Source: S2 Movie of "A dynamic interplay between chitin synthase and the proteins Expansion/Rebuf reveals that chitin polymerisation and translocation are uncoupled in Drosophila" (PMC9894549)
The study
The authors examine how the chitin synthase Kkv and the proteins Exp and Reb work in chitin deposition in Drosophila embryos, using normal and altered versions of these proteins. Salivary glands, which do not normally deposit chitin, serve as a test tissue.

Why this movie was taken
It is live imaging to follow Kkv and chitin together over time. It shows the salivary gland of a living stage 15 embryo, in lateral view, carrying GFP-kkv (GFP-tagged Kkv), ChtVis-Tomato (a live chitin probe) and expΔMH2 (Exp lacking its Nα-MH2 domain). Green should be GFP-Kkv and red the chitin probe, inferred from the fluorophores since the frames carry no channel labels. Single panel, both channels merged; one optical section, 63× oil objective with 2× zoom, one image every 3 s, 30 frames. The printed clock (min:s) runs from 00:00 to 01:27. No scale bar is visible in the frames supplied.

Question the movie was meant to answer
How are the GFP-Kkv and chitin signals positioned relative to each other, and does this change over time?

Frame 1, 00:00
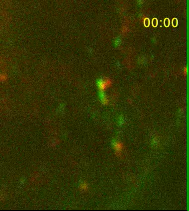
The salivary gland is a tube of secretory epithelial cells around a lumen, and it normally makes no chitin. In chitin-producing epithelia, Kkv sits in the apical membrane, polymerises UDP-GlcNAc on its cytoplasmic side and passes the growing chain through its own membrane channel to the outside. Exp or Reb is also needed for chitin to be deposited extracellularly; without them, Kkv still makes polymer, which collects inside cells as membrane-less punctae [PMC12431666]. Here Kkv is paired with an Exp lacking its Nα-MH2 domain, so the test is what becomes of the synthase and any polymer.

At the start, Kkv is concentrated in discrete puncta, probably vesicles or endosomal compartments, and also forms a faint, diffuse band along one border of the tissue. The band may be membrane or cortical Kkv, but it gathers no probe, and no chitin-filled lumen lies in this section. Several puncta carry Kkv alone. In the brightest, elongated structure, the chitin probe lies against one end of the Kkv signal, overlapping only where they meet; a second pair is similarly offset, and a fainter punctum overlaps more closely. A few spots carry the probe alone.

Polymer may therefore stay beside the synthase, as a particle held on a Kkv vesicle or in an adjoining compartment. However, ChtVis is itself secreted cargo, and movement between channel scans could shift the signals, so the coming frames must show whether the pairs travel together.

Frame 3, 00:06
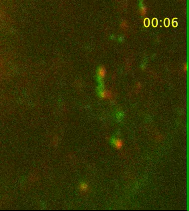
The Kkv compartments are being remodelled within seconds, yet the synthase and chitin probe stay next to each other. On the large Kkv structure, the probe first stretches along one flank from the upper end, then resolves into two foci, one at each end of a longer Kkv strand. A tubule extending or beginning to divide would look like this, as would two compartments sliding past each other; a trace of probe already at the lower end means that focus may have grown in place.

The smaller pair below it barely moves and keeps its side-by-side arrangement, so motion between scans is unlikely to explain its offset. The probe lies to the same side in most pairs, so channel misregistration could contribute, although the closely overlapping punctum argues against that alone. Another pair becomes clear farther up. Kkv-only puncta shift or fade, and one now appears as two, consistent with vesicle traffic or movement through the section. No chitin-filled lumen appears.

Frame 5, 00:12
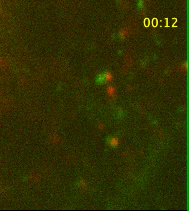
The chitin probe and Kkv can come apart: one probe-rich focus has lost contact with the large Kkv compartment, while the other stays attached. By 00:09 the Kkv strand has drawn back from its lower end, leaving that focus almost in place across a gap, and by 00:12 Kkv has rounded up into a compact body. The strand did not split into two Kkv-bearing halves, so a retracting tubule that sheds a probe-rich carrier, or two touching compartments letting go, now fits better than Kkv dividing. Tilting of the strand out of the plane could also shorten it.

The offset also varies elsewhere. The closely overlapping punctum becomes side by side as it dims, whereas the smaller bright pair overlaps more as its Kkv weakens. A fixed channel shift cannot explain these changes, although it may still add to the shared direction. The freed focus is probably intracellular cargo containing polymer, but probe alone cannot prove chitin.

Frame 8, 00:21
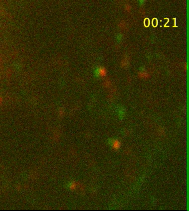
The chitin probe and Kkv stay coupled in the main pair as it moves, while the probe focus that had come away is lost. The pair drifts a short way between 00:18 and 00:21 and keeps its side-by-side order, as expected of two domains of one organelle or two tethered vesicles. Its Kkv part becomes smaller while the probe part stays bright.

The separated focus nearly touches the pair again at 00:15, so the release I described at 00:12 was not final. It then moves off and spreads, leaving only a faint streak by 00:21. Because neighbouring probe foci remain bright, bleaching is unlikely; it probably left the plane or dispersed, and nothing shows secretion.

The smaller bright pair becomes more clearly offset again, and the lowest pair sharpens as it shifts. A newly visible pair has Kkv above its probe rather than beside it, further weakening a fixed channel shift. A nearby Kkv punctum brightens without probe, so synthase alone does not guarantee detectable polymer.

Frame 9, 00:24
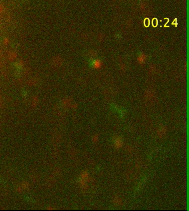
The tissue probably shifts in depth between 00:21 and 00:24, because many puncta change at once in both channels without any common sideways slide. A group of Kkv and probe puncta appears at one margin, where diffuse signal also rises, as if a neighbouring part of the gland had entered the section.

Within this change, the main Kkv–probe pair is displaced further the same way as in the last interval and keeps the probe on the same side of Kkv, although the Kkv part is a little dimmer. The Kkv-only punctum below it hardly shifts, and the smaller bright pair moves only slightly in a different direction. The main pair may therefore be carried independently, perhaps along the cytoskeleton, but tilting of the tissue could contribute. Staying together through the jump favours physical linkage over chance contact: one organelle with two domains, tethered vesicles, or a polymer particle held on a Kkv vesicle.

The smaller bright pair dims and blurs in both signals, now overlapping more. Joint loss suggests it is leaving the focal plane, so this overlap is weak evidence of mixing. The Kkv-only punctum becomes a faint, bent strand; it may be a tubulating endosome, but a different slice through the same structure or clustered vesicles would look similar. It still gathers no detectable probe.

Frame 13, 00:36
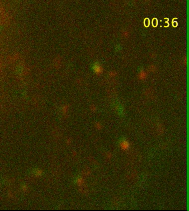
The Kkv and chitin-probe domains of the main pair stay together while the gap between their centres narrows. The probe stays on the same side of Kkv as both dim, and by 00:36 their separation is about two-thirds of that at 00:27, so they overlap more. Partial rotation of a two-domain organelle, or of a particle attached to a vesicle, would look like this; true mixing is possible, but one plane cannot separate them. The pair wavers and then drifts toward the strand rather than continuing a run, so directed cytoskeletal transport now looks less likely.

The smaller pair nearly vanishes at 00:30 and a bright pair appears close by at 00:36, with Kkv directly above its probe. If it is the same one, it left and re-entered focus with a new orientation, and its overlap at 00:24 was not lasting mixing. The Kkv-only strand fades and returns similarly, then looks more compact, still without clear probe.

A probe-rich focus low in the section persists from 00:27 to 00:33. It looks almost free of Kkv but carries a weak trace at 00:27 and 00:30, unlike the focus that separated from the main compartment earlier. New pairs appear, but no chitin-filled lumen does.

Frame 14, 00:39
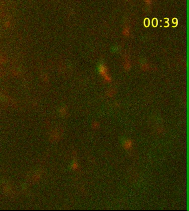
The chitin probe now reaches well beyond Kkv. In the bright pair above the Kkv-only strand, the compact probe focus has become a short, two-lobed streak, with Kkv confined to the end farther from the strand and overlapping only there. The separate probe focus beside it at 00:36 has probably come into contact, since that focus is no longer distinct and the pair has shifted toward where it lay. Alternatively, a probe-rich tubule may be growing from a compartment whose other end holds the synthase. One 3 s step cannot distinguish docking from extension, and neither shows chitin being synthesised.

Puncta across the whole section change in this step, and they move in different directions, so the plane has probably moved slightly in depth. The Kkv-only strand disappears; as it faded and returned before, leaving focus is likelier than disassembly. The bright pair below it dims in both signals but keeps Kkv and probe offset. The lowest pair either travels upward with its order unchanged or is replaced by another, so tight association with partial overlap remains the recurring arrangement.

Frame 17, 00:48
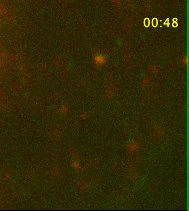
The main Kkv compartment and a probe-rich focus come together, and the assembly then turns crosswise, with both signals largely overlapping. At 00:42 the streak resolves into a Kkv–probe pair and a nearly separate probe focus. By 00:45 that focus is brighter and pressed against the pair, below it. At 00:48 a single body remains a little farther along, but its probe is still elongated, now at right angles to the axis seen 3 s earlier, with Kkv near its middle. Two linked probe foci lying side by side around Kkv fit that shape better than fusion into one compartment, although loss of one focus from the plane is possible. This also weakens the growing tubule I proposed at 00:39: two bodies touching, parting slightly and meeting again fits better.

The bright pair below keeps its offset as its Kkv dims, so the new overlap is local. The lowest pair also overlaps more, but dimly. A Kkv-only punctum near the main body drifts and shrinks without gaining probe. Association is therefore dynamic, ranging from adjacent to overlapping, and still no chitin-filled lumen appears.

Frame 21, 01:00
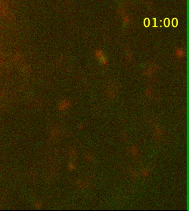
The Kkv compartment and its probe foci remain together while the whole assembly turns. At 00:51 a strong probe focus sits at the upper end with a weaker one beyond Kkv. At 00:54 the strongest focus lies below Kkv, at 00:57 probe flanks Kkv crosswise on both sides, and by 01:00 Kkv occupies the middle of a short, dimmer chain with probe toward both ends. The probe stays elongated in every frame while its axis swings, so fusion is unlikely; tumbling of a multi-domain organelle, tethered vesicles rolling around one another, or polymer particles attached to a Kkv vesicle all fit better. The changing order also rules out a fixed channel shift as the main cause of the offset.

Two dim probe foci elsewhere converge and end as one larger focus without clear Kkv, perhaps by docking or fusion. The Kkv-only punctum above the main body appears to drift until it lies beside a probe focus, though its dimness makes tracking uncertain. The lowest pair stays associated, and no chitin-filled lumen appears.

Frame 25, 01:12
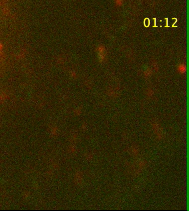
The main compartment stays nearly in place but reorders its domains again, with Kkv and the chitin probe staying in contact. The chain seen at 01:00 becomes a strong probe focus above a weaker Kkv domain by 01:06, with a little probe still on the Kkv part. This order holds through 01:09. By 01:12 the probe is dimmer and spread along the Kkv part, while Kkv itself holds its brightness and the two lie closer together. Association without full overlap thus persists for several seconds, as expected of linked domains, tethered vesicles or a particle held on a vesicle. GFP fades across the whole section while the probe background does not, so bleaching is likely and apparent probe-only areas need caution.

Elsewhere, a probe focus with at most a trace of Kkv beside it drifts with increasing speed from 01:03 and brightens. It could be polymer released from Kkv, secreted probe alone, or a pair whose Kkv is too faint to see. Near it, faint Kkv and probe are offset at 01:03, Kkv is lost by 01:09, and an offset pair is back at 01:12, perhaps the same one.

The joined probe focus I noted at 01:00 shows two parts again at 01:03, weakening fusion.

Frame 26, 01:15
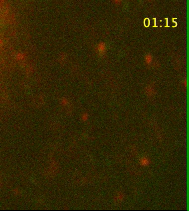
The main compartment now has Kkv and the chitin probe largely overlapping: the probe brightens into a compact focus, and Kkv, no weaker than at 01:12, moves up onto it, with a faint extension below and to one side. Linked domains tilting toward the optical axis would look like this, as would tethered bodies stacking in depth, so the added overlap need not mean mixing.

Many probe foci brighten or appear in this same step and diffuse probe rises at one margin, so the section has probably shifted in depth again. The main probe's recovery is then best read as focus or orientation, not new polymer.

The brightest newcomer, near the border that carried diffuse Kkv, has weak Kkv beside its probe, so close association is not unique to the main compartment. The other probe foci that brighten show no clear Kkv, but with GFP this weak they cannot be called synthase-free. The bright focus at the field edge has probably moved partly out of view, since a cut-off probe signal now lies farther along that edge. The dim offset pair nearby is replaced by a brighter probe focus with at most a trace of Kkv; it may be the same pair turned, or a different carrier entering the plane. No chitin-filled lumen appears.

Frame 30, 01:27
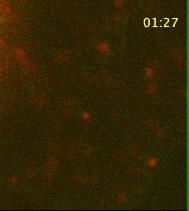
The chitin-probe carriers keep moving and meeting one another, and the Kkv still visible stays with the probe. In the main compartment Kkv largely overlaps the probe at 01:18, with an extension below; by 01:21 it is much weaker and lies mainly below, and it is barely detectable as the probe broadens by 01:27. A turning two-domain organelle could look like this, although weak GFP limits the reading. The bright probe focus near the tissue border also keeps faint Kkv on one side from 01:18 onward, a second case of adjacency.

Elsewhere, a probe focus backs away at 01:18, then moves steadily toward a dimmer, nearly stationary one, as directed transport would look, but they have not joined. Two central probe foci are apart until 01:21, form a two-part body at 01:24 and leave one compact focus at 01:27. Docking or fusion fits, but faint signal where one began means it may simply have left focus. A weak Kkv-only punctum persists near the margin with stronger background.

Over the movie, Kkv and probe are mostly adjacent or partly overlapping, with changing order and occasional separation. Polymer retained near its synthase inside cells is plausible, but probe alone cannot prove it; no chitin-filled lumen appears.

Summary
Chitin-producing epithelia use Kkv to polymerise UDP-GlcNAc and pass the chain across the membrane, with Exp or Reb needed for extracellular deposition. Without Exp/Reb, Kkv still polymerises, and chitin collects inside cells as membrane-less punctae [PMC12431666]. In this gland, Kkv works with an Exp lacking its Nα-MH2 domain, and both Kkv and the chitin probe appear mainly in small, mobile puncta. A faint diffuse Kkv band along one tissue border gathers no probe, and no chitin-filled lumen appears in this section.

At 00:00 a long Kkv compartment carries probe mainly against one end; by 00:12 it has rounded up and a probe focus without visible Kkv has separated. The remaining pair moves together, side by side, from 00:18 to 00:24, and its two signals draw closer by 00:36. A probe-rich, two-lobed streak forms at 00:39, and from 00:45 to 01:00 the assembly turns as a unit, with the signals overlapping most at 00:48 and Kkv in the middle of a chain at 01:00. Linked domains of one organelle, tethered vesicles, or polymer particles attached to a Kkv vesicle would all behave this way. Many puncta change together at 00:24, 00:39 and 01:15, probably because the section shifts in depth, so identity across these steps is likely, not certain. GFP fades throughout while the probe background stays steady, as expected of bleaching.

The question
The movie answers partly. Kkv and the chitin probe are mostly adjacent or partly overlapping, their centres often about one punctum width apart, and their arrangement changes within seconds. Adjacency is clearest at 00:00 and 00:21, strong overlap at 00:48 and 01:15–01:18, and changed order at 00:54–01:06. Separation of a probe focus shows at 00:12, though it nearly touches Kkv again at 00:15. Kkv-only and probe-only puncta also occur.

The changing order argues against a fixed channel shift as the whole cause of the offset, though early pairs mostly point one way and a small shift may add to it. One plane every 3 s cannot separate fusion from stacking, and fading GFP makes late probe-only foci, as at 01:27, unreliable. Without a control here, the arrangement cannot be attributed to expΔMH2. In other work, glands given Kkv alone also held chitin particles that did not colocalise with cytoplasmic Kkv vesicles, with no luminal chitin fibres [PMC4305360].

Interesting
1. Kkv and probe stay linked while the assembly turns (00:45–01:06). Polymer may be a particle held on the outside of a Kkv vesicle, or occupy a separate domain of one endosome or Golgi-derived organelle. How a secreted probe would reach a particle in the cytoplasm is unclear. Confidence is moderate for association, low for its structure. Fast volumetric super-resolution imaging with Rab and Golgi markers and a membrane label, plus correlative electron microscopy, would test this.

2. Some Kkv puncta lack detectable probe, notably the one below the main pair through 00:36. They may hold inactive synthase, or the probe may not reach polymer there. The observation is fairly sure early on, the cause unknown. Catalytically dead Kkv and a chitin-binding-dead probe, compared with staining of fixed glands, would help.

3. Probe-rich foci move and meet away from visible Kkv (01:03–01:27). They could carry released polymer, or only secreted probe. Movement is likely, synthase-free status uncertain: the brightest late focus near the tissue border still has faint Kkv beside it, while the two central foci that meet show none clearly. Imaging ChtVis without Kkv, using a more photostable Kkv tag, and acutely disrupting microtubules would separate these possibilities and test directed transport.

